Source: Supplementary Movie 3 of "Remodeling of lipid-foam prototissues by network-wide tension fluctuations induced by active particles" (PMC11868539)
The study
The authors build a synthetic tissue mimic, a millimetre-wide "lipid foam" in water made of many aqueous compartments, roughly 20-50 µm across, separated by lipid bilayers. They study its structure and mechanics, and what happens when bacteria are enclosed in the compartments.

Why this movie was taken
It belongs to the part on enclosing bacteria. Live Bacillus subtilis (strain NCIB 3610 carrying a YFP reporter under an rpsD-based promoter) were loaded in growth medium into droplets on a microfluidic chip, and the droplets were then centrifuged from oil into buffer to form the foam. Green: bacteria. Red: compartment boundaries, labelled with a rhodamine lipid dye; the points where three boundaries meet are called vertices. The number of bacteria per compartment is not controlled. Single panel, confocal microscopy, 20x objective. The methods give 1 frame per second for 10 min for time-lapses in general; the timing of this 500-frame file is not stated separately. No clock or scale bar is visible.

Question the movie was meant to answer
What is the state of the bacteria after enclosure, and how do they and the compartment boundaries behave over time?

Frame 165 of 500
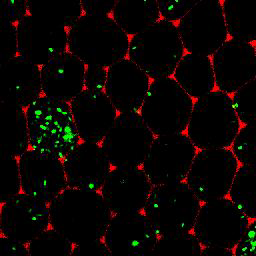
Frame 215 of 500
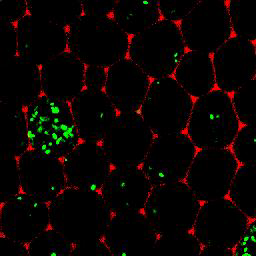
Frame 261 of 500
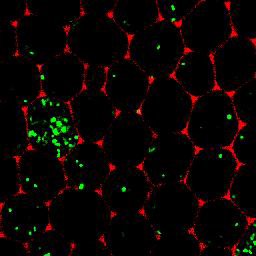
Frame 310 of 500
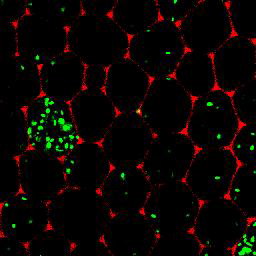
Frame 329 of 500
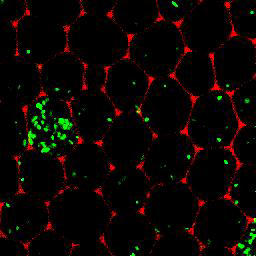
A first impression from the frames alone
YFP-bearing vertices become more common, as if Plateau borders slowly collect bacteria. At the start hardly any vertex carries overlapping YFP. The mid-field vertex is faint by about 115-215 and bright from about 286 to the end. Overlap also appears at the corner crowd's upper vertex in several late frames (about 371-375, 458, 485) and at the vertex above the main crowd. If cells partition into the lipid/oil-rich borders, those borders could act as traps, or as channels linking compartments without any bilayer being crossed. The traffic is not seen; that part is speculation. A general rise in visible cells could produce part of the trend.

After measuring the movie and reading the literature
One foam junction, not many, gains bacterial fluorescence
In one movie of a lipid foam holding live bacteria, one of 65 wall junctions slowly gained a fixed, bacterium-sized fluorescent spot and a second brightened weakly, while the other 63 showed no lasting build-up.

Two tests this claim needs cannot be run: there is no z-stack along a border, and no second movie with bacteria. The remaining test, counting vertices against cell number and shifted points, came out against foam-wide collection.

The first reader saw yellow vertices become commoner and proposed that the foam's oil-rich borders slowly collect bacteria. The movie supports less. One vertex of 65 changes clearly: its green level climbs from 13 to 170 and is above threshold in every one of the last 100 frames, against 1% of the first 100. The rise is present in frames without a neighbouring cell, although such frames are scarce after 275. The final spot lies within the range of single cells and moves by about 0.2 px. A second vertex brightens weakly, 6 to 52. The corner-crowd site is not confirmed: its core stays dark while crowded cells press against it.

The other 63 vertices end at 7-21. Occupied vertices rise from 0.1 to 1.35 per frame among 56, and two sites supply 1.30 of that. Without them, occupancy rises about as much as in the lumen and ends below shifted points, 0.0035 against 0.0073. Against this, at a higher threshold the remaining vertices rise 2.5-fold and the lumen 1.6-fold, on few pixels, and cells beside a few other vertices become much commoner. Visible cells nearly double.

What is the spot? I infer a nearly immobile cell in or against one border. Its gradual brightening over some 200 frames, together with the weak site and the onset of foam drift, suggests slow entry into the optical section. That cause is untested, and part of the data disagrees: other fixed spots do not brighten together, and faster stretches coincide with cells visiting the cusp beside the vertex. A cell stuck on the watery side, or material from a damaged cell, remains possible. Movement along a border or between compartments was not seen.

Fig. 2c shows two yellow vertices at both 0 and 600 s, so lasting overlap recurs at a minority of vertices and can be present from the start. The passages I read do not comment on it. Oil-decorated vertices make a border trap conceivable but do not test it. Swimmers gathering in corners is known elsewhere.

Verdict: one real, site-specific event; the collecting-border reading is not supported.

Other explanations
1. Cells adhering in the water-filled cusp beside the vertex, blurred onto it (about 22%). For: repeated cusp occupancy, up to 52-80% of frames in some 25-frame bins, some of it coinciding with the faster rises. Against: the core stays bright in frames with no adjacent cell, though those are few after frame 275.
2. YFP or other green material from a damaged cell in the border (about 12%). For: gradual filling; early green follows the red Y-shape. Against: the end point is a compact 18 px spot, not the 33 px red area. Colour compression could give the Y-shape (inference).
3. Borders as general traps that fill with time (about 5%). For: the 2.5-fold rise at threshold 100 without the top two. Against: 63 of 65 vertices stay at 7-21; without the top two, occupancy at threshold 60 is below shifted controls.
4. Red-to-green bleed-through (about 1%). Against: brighter red vertices have no green; the mid site's red falls late while its green stays high.
5. More cells in plane: explains the corner site and passing overlaps, not the fixed spot (13-fold against ~1.8-fold).

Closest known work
PMC11868539 (source, opened): nearest. Same system; Fig. 2c already shows persistent yellow vertices. Left as new: only the time course of one vertex brightening (1 of 65, plus one weak).
PMC4876399 (opened at keyword passages): sperm concentrate in microchannel corners, up to 200-fold over bulk. Same: swimmers and corners. Differs: solid walls, moving swimmers, no oil border; it cites work on bacteria in corners.
PMC9407364 (abstract only): E. coli inside giant vesicles push out membrane tubes holding cells; single vesicles, not foam vertices.
PMC7407938 (abstract only): honeycomb droplet-interface bilayers with Span 80; no bacteria in the abstract.
Searches for bacteria in Plateau borders, foams and at oil-water interfaces gave no direct match in the open corpus.

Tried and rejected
Foam-wide accumulation: not supported by per-vertex traces and shifted controls. Spill-over: rejected up to about frame 275, thinly sampled later. Bleed-through: rejected. Duplicated frames: none, smallest frame difference 3.96. Lateral drift: corrected. Axial drift: could not be tested; vertex residual 0.37 px median (a first version gave NaN) is unspecific. Enrichment of static spots at vertices: 2 of a handful within 2.5 px, where vertices cover 2.2% of area; post hoc, too few. Not run: z-stack test (no data), repeat in a second bacterial movie (none supplied).

